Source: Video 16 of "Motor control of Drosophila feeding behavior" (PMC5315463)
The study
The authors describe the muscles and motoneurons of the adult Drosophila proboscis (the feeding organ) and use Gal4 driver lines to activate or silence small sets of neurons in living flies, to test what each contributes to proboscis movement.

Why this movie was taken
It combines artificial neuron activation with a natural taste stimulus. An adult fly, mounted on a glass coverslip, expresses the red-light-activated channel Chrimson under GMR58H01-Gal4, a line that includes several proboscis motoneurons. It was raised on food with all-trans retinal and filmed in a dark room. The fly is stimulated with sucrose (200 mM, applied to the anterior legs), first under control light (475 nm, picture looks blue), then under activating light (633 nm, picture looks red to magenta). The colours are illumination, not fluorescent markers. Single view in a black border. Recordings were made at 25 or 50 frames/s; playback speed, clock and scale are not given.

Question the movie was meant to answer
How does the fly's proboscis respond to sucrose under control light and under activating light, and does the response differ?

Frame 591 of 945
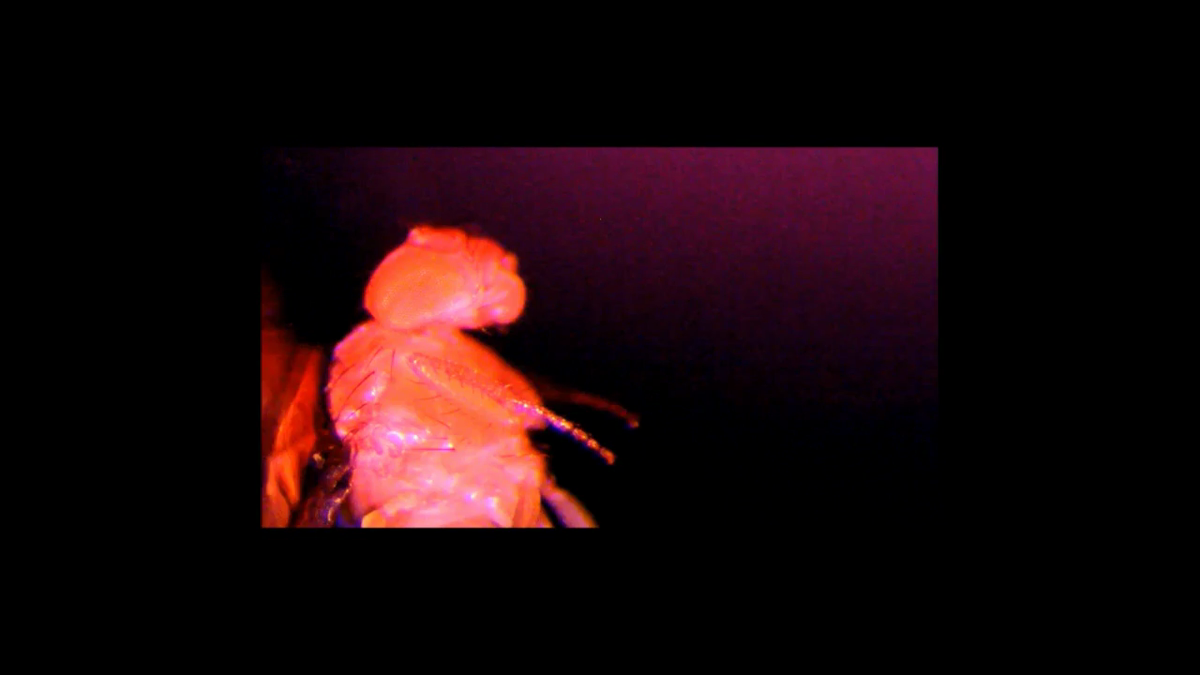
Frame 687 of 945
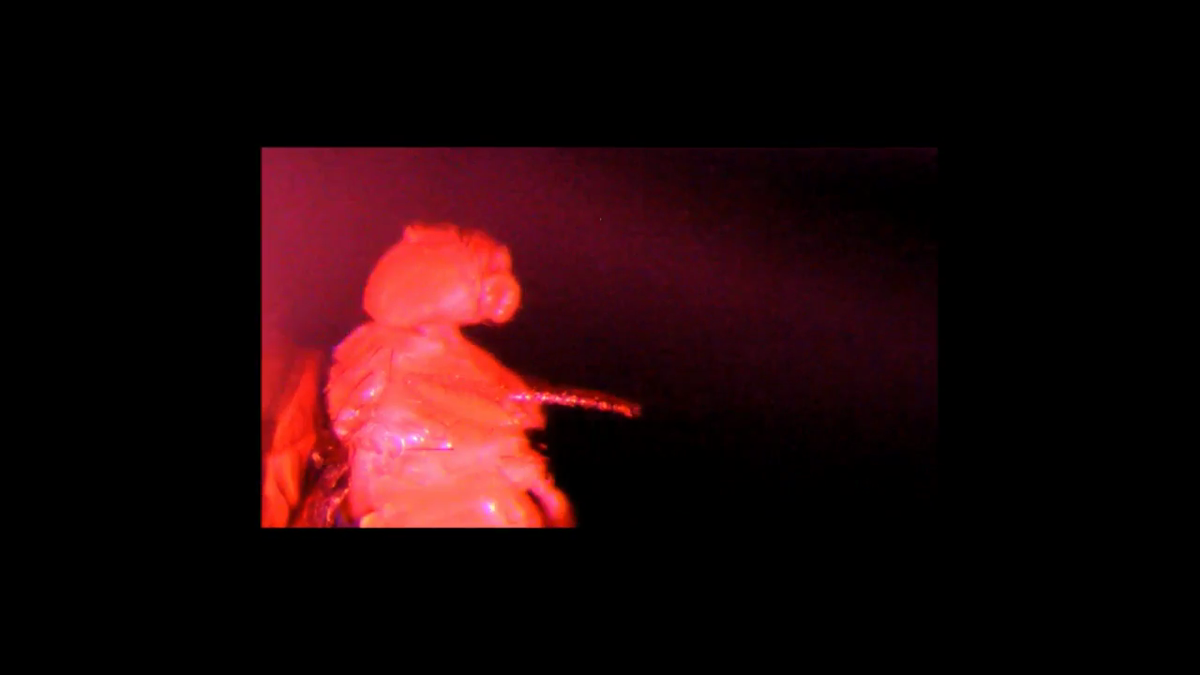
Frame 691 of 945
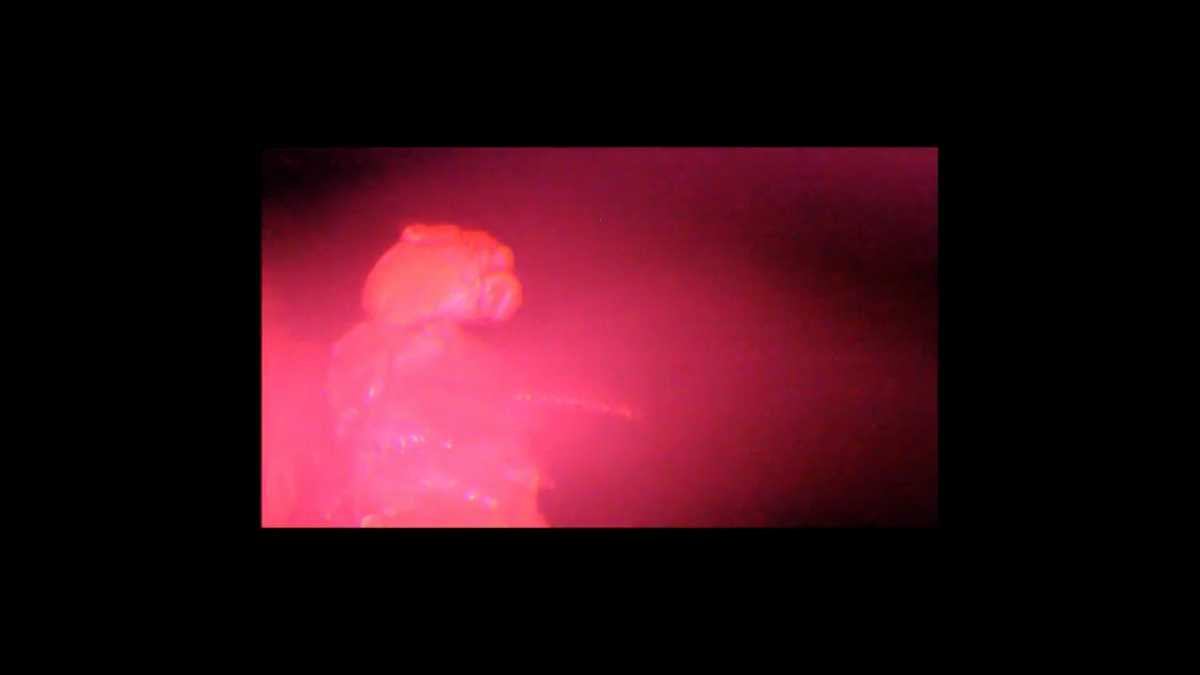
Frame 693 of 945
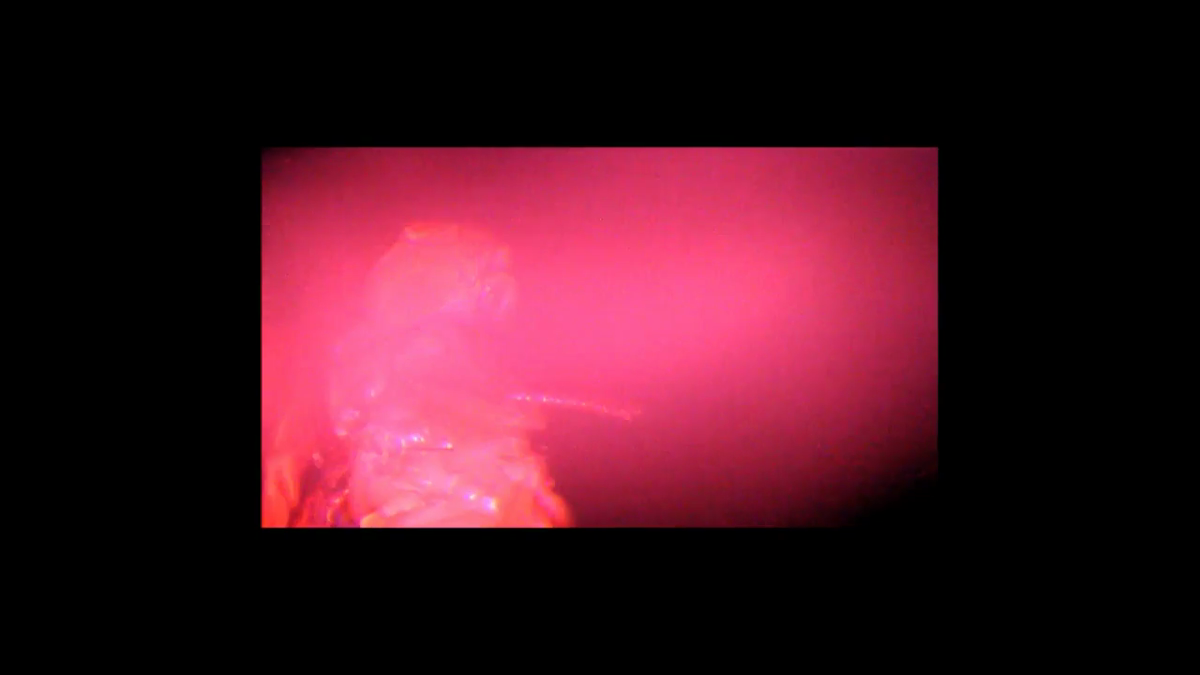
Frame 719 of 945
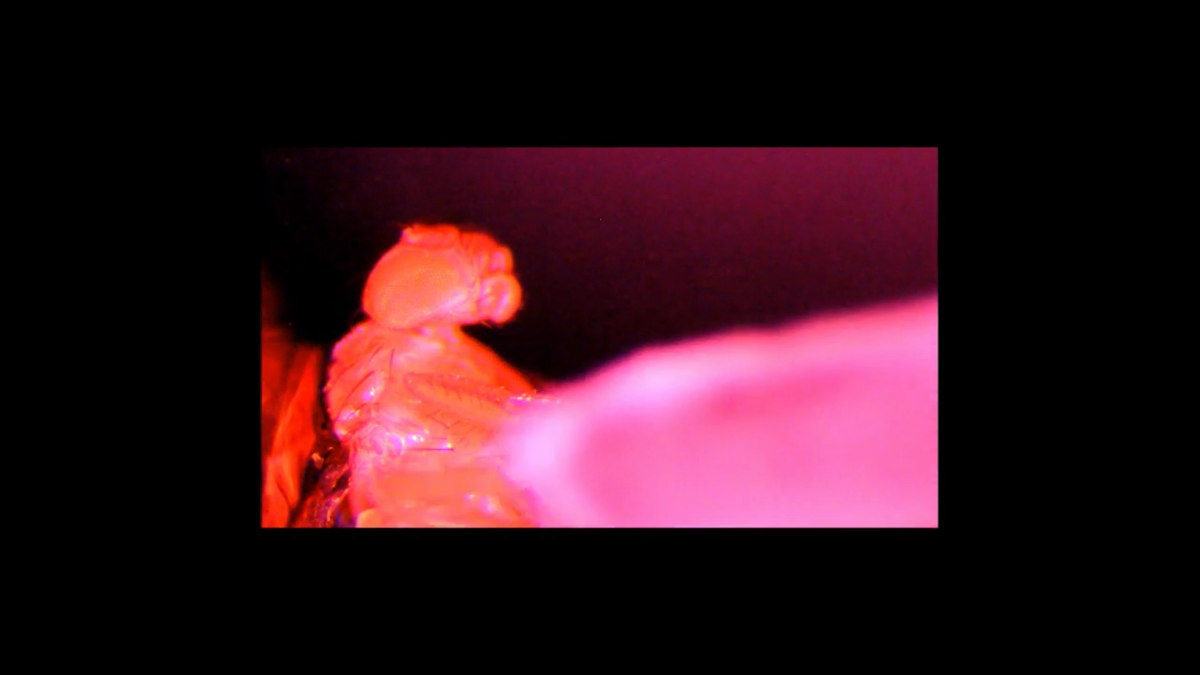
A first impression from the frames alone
Labella probably open on a folded proboscis and stay open as long as activating light is on. Seen: the smooth mouthpart bulge (591) becomes a rounded lobe with a rim and central hollow within about ten frames, after the light is already steady. It keeps this form whenever uncovered up to the last frame. The rostrum and haustellum do not move. Inference: Chrimson drives labellar opening without the extension steps that normally precede it, so the last stage of the feeding sequence can be produced alone. There is no visible flicker or decay over about 350 frames, so drive or muscle tension is maintained, or the labella stay open passively once spread.

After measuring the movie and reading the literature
Red light spreads a folded fly's mouth lobes
In one filmed fly, red light changes the tip of the folded feeding organ within about ten frames into an open-looking lobe that lasts to the end of the movie, and the paper already reports this as spreading of the mouth lobes.

A fly tasting sugar normally lifts the rostrum, swings out the haustellum, extends the labella and then spreads them (Figure 1). The first reader saw that under activating light the tip of a folded proboscis becomes a rimmed, hollow lobe and stays so.

Some tests cannot be made here: this fly is seen only from the side, the light never goes off, and there is no retinal-free fly. The evidence is one fly and one light onset.

Within that limit the change is real. The mouthpart pattern is constant in blue light and still closed in the first red frame kept (0.98). Within about ten frames it changes; by frame 621 it matches the spread form at 0.96. The first step overlaps the lamp's rise. After correction for head movement, mouthparts match the closed form at only 0.74-0.82 from 621, while eye, thorax and top of head stay at 0.93-0.99. From 621 to the end, 161 of 163 sampled frames resemble the open form; poor matches are leg cover or head movement. The match weakens slightly with time, so 'no decay' is approximate.

The proboscis is not quite still. The lobe's upper edge moves back about 8 pixels and the tip 3-4, without matching eye movement. The tip shift is no larger than earlier drift in blue light and partly relaxes, so this clip alone is weak evidence of retraction; the paper plots a slight retraction across flies (Figure 9A).

In the paper's front view of the same line, heat-activated, the labella are narrow in 8 of 8 samples before, a broad disc in 12 of 15 during, and narrow in 9 of 10 after; the rest are covered or unclear. That supports spreading, and argues by analogy against lobes that lock open. A second line behaves alike. Supplementary file 1 gives 45 of 49 Chrimson flies and 0 of 72 controls, without separating spreading from retraction.

So driving this line spreads the labella without the usual extension. It is not the last stage 'alone': the line includes MN1, credited with retraction that blocks sugar-evoked extension.

The source paper says all this. Its text reports spreading with Chrimson, and Figure 8C shows matching stills with an arrow on the lobe; its legend's 'extension' conflicts with text and plot. Which motoneuron opens the lobes stays untested: the 2017 authors favour MN8, with silencing negative (0/12), and a 2020 study assigns opening to muscle 7. The line contains both. The observation stands; it is already published.

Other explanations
1) Lamp-switch artefact: seen against, the closed pattern remains at 591 under red (0.98) and control patches stay at 0.93-0.99 while mouthparts fall to 0.74-0.82; about 2%.
2) Only retraction or rotation of the lobe, no opening: not excluded by this side view alone. Against: front-view disc in the same line, the paper's reading; about 4% as sole cause.
3) Startle or visual response to red light: against, 0 of 72 controls, with the scoring caveat above; about 1%.
4) Passive locking open after a brief drive (a rival only to 'maintained drive'): untested in this fly since light never goes off. Against by analogy: labella are narrow again at 22 C in Video 14, though the cut hides how fast; about 7%.
5) Spreading as the last stage 'alone': too strong, since the line also drives retraction that blocks extension.

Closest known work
PMC5315463 (opened, source paper): same line, activator, movie and conclusion; adds MN1 retraction and favours MN8 for spreading. Nothing is left as new except a frame-by-frame description. PMC7316511 (opened in passages, eLife 2020): CsChrimson in split-GAL4 lines; muscle 7 has activation and silencing phenotypes for labellar abduction (opening of the two lobes), mn1 activation gives retraction. Same movement, cleaner lines; differs in the motoneuron credited.

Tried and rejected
A rim-to-hollow brightness ratio was noisy and did not separate closed from open, so hollow depth is not measured; template correlation was used. Templates come from the same fly, so the score measures similarity, not degree of opening. An uncorrected eye control fell too (median 0.88); shift-corrected patches were then run. Playback freeze rejected: no near-identical successive kept frames in red. Blue footage before 457 is too dim to score labella, and the cut at 457 separates recordings. No times in ms, since frame rate and playback speed are unknown. Two literature searches only.

